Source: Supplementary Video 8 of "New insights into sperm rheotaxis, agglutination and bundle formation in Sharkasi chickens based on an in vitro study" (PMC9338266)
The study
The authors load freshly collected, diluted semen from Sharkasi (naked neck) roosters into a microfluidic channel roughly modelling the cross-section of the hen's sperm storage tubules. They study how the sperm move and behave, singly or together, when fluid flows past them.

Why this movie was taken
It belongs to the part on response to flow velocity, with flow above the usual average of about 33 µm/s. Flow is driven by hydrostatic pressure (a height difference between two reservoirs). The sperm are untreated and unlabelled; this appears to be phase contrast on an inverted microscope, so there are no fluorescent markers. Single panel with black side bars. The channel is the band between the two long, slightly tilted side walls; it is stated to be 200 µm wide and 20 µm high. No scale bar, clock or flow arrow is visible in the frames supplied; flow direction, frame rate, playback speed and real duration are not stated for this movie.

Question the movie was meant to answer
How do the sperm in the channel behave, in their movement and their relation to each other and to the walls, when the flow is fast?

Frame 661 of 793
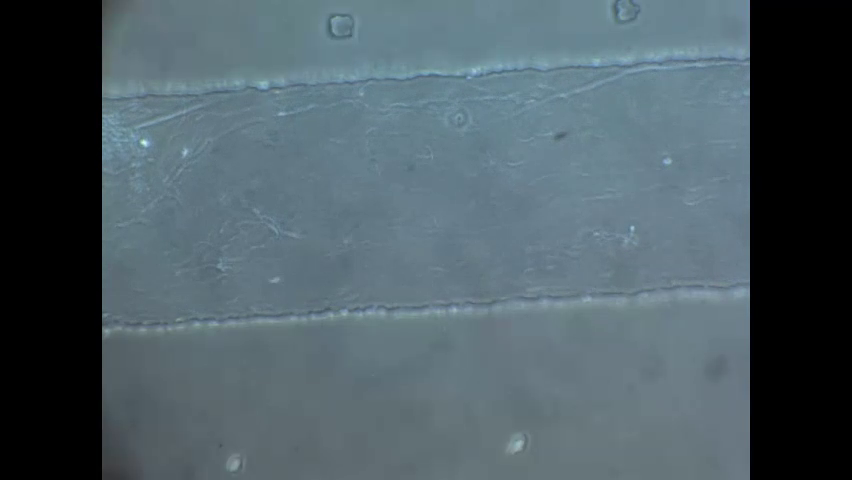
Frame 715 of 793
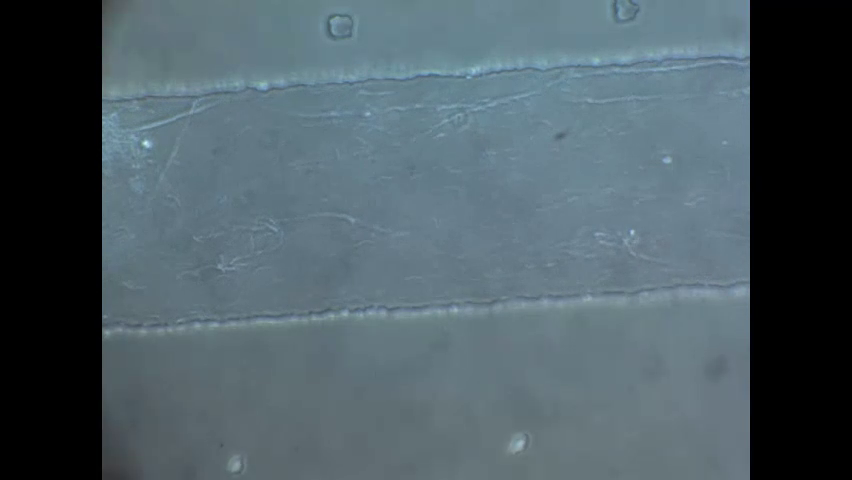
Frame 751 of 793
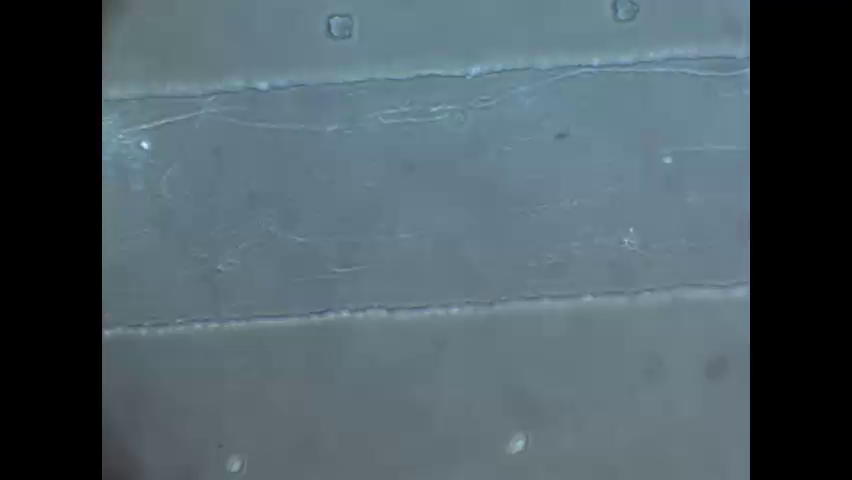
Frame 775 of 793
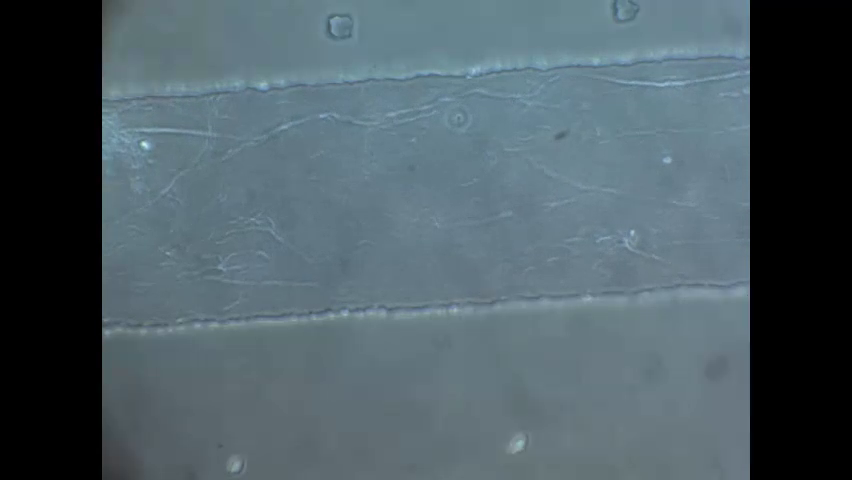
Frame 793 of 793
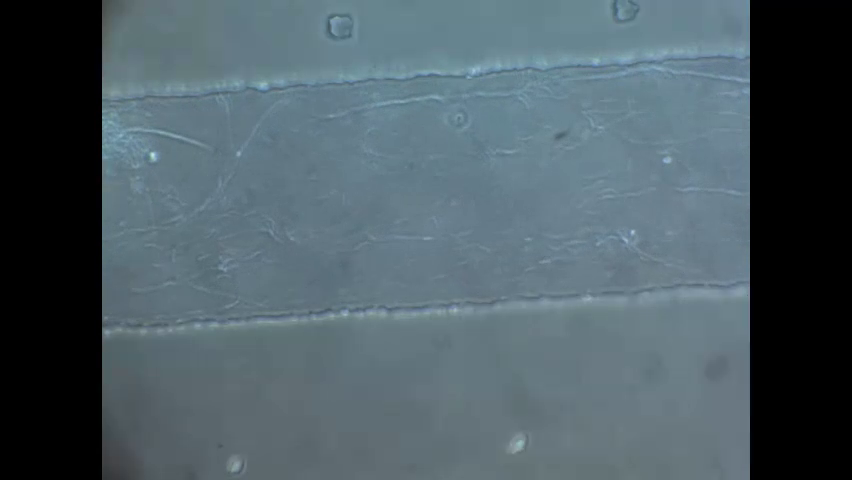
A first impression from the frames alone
A strand freed from the wall keeps its free end pointing upstream. Seen: this smooth strand touches the upper wall at its upstream end through most of the movie. From about frame 763 that end leaves the wall and swings into the lumen, while the other end stays in the mass at the downstream edge. At 770 it is almost parallel to the channel, and by 793 it is a smooth arc with its upstream tip clear in the lumen. Established: a limp filament held only at its downstream end should be folded over by flow and trail downstream. Inference: the strand may be a stiff multi-sperm bundle, may be pushing upstream by its own beating, may sit in nearly stalled fluid, or may have its tip stuck to the floor or roof. It is one of the few places where posture could separate active from passive holding. The notes use the event mainly to correct the tether reading.

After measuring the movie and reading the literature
Sperm strand slips off its wall knot
In the last second of one film the upstream end of one strand of rooster sperm swings away from the wall, apparently still caught on another sperm thread; it looks free for only the last few frames, too short a time to show whether it holds itself against the flow by beating or just by being stiff.

What cannot be tested comes first: this is one event in one movie, with no immobilised sperm, focus series or longer record, so the cause of the posture stays inferred.

The first reader saw a smooth strand beside the upper wall swing its upstream end into the lumen near the end of the movie and hold it pointing into the flow. The swing is real. Flow runs right to left, and the strand's chord turns from about +18 degrees (towards the wall) in sampled frames 641-741 to about -24 at 783, then about -17 by 793. Drift and repeated frames do not explain it. It begins about 751-759, before the stated 763.

What does not hold is that the end is free from 763. It lies in a knot just below the wall, shared with a wall-tethered diagonal bundle and with a strand from upstream. The upstream strand leaves at 761. The diagonal stays across the end; at 773-779 a thread runs from the wall to that region and bends there into the diagonal, and contact is still seen at 781. The simplest reading is that the thread was holding and pulling the end, though one focal plane cannot separate a bond from an overlap. The tip looks clear only in the last six decoded frames, 783-793.

Would a limp filament have folded by then? One particle path, ending within about 10 pixels of the tip, gives about 7.6 pixels per frame, so fluid there is not stalled, but flow at the strand's own height is unknown and an automated score was ambiguous. Only about one strand length of fluid passes in the last 12 frames. The bend partly relaxes rather than growing, a small change that suits elastic recoil but would also suit thrust. A static dark mark at the final tip position keeps a re-stuck tip possible. From general knowledge, bonded flagella should be stiff enough to stand briefly in such flow, so posture does not separate active from passive holding. The reported bundle speed, about 31 µm/s, is well below local flow if the film is 30 frames per second, stated only for the CASA videos.

The source paper already reports bundles sticking to walls and each other and swimming upstream, and Fig. 2B shows such a knot; it does not describe this detachment. Sampled frames of Videos 4-7 show no second case, and only Videos 6 and 7 are comparable. Clustered bull sperm keep upstream orientation without tethers.

Verdict: a real but ordinary event, probably slippage of a multi-bundle attachment with a very short free interval; one case, mechanism untested.

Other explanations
1) Active upstream thrust (positive rheotaxis). For: bundles swim upstream in the source paper, 85% positive rheotaxis; the partial straightening against flow is what thrust could also give. Against: bundle speed is about 31 µm/s while the particle near the tip moves 6.7 µm/frame, about 200 µm/s if 30 frames/s. Untested: beating, because decoding keeps every second frame. About 12%.
2) Tip re-stuck to floor or roof at the static dark mark. For: tip at 783-793 lies within a few px of it. Against: the traced tip passes y 154-157 at 783-785 and returns to 143-149, although the end trace is itself uncertain by several px. About 15%.
3) Stalled or reversed fluid at the strand. For: the automated score was ambiguous at 763-793. Against: the particle path. Flow at the strand's height unknown. About 6%.
4) Compression or drift artefact. Against: coherent swing over more than 15 decoded frames with static features fixed. About 2%.

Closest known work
Nearest opened: PMC9338266 (source). Same: wall and inter-bundle adhesion, upstream swimming. Left as new: one undescribed slippage of such an attachment, with a very short free interval.
PMC9640612 (opened at matching passages): same group, Sharkasi bundles stick to channel walls and stationary objects so as not to be swept away; no release event in those passages.
PMC9535079 (opened at matching passages): untethered bull sperm clusters keep upstream orientation and are swept away less in strong flow of viscoelastic fluid; differs in species, fluid and tether.
PMC4804285 (opened at matching passages): human sperm upstream reorientation as a passive process; free single cells.
PMC4031982 (not opened, abstract only): upstream navigation by mammalian sperm.
Searches on flagellar stiffness and flow-facing clamped filaments found no direct match.

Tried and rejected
Correlation flow map by depth: dominated by static structure, no usable speeds. Blob linking with shuffled null: errored after reporting blob density. Path-score velocity with time-shuffled null: peaked at or near its 2 px/frame cut-off near the strand, and rightward beat leftward (0.71 vs 0.57) at 763-793; its mid-channel control gave only a broad leftward plateau, so it is not used for speed. First ridge tracer: errored, then jumped to the wall in 783 and 789; replaced by a check. Tip positions in a check before 783 include neighbouring strands, so only angles are used there. Depth labels in checks are about 16 px short of the true distance from the wall near the strand (comparison with). Stalled fluid was disfavoured by one particle path only.

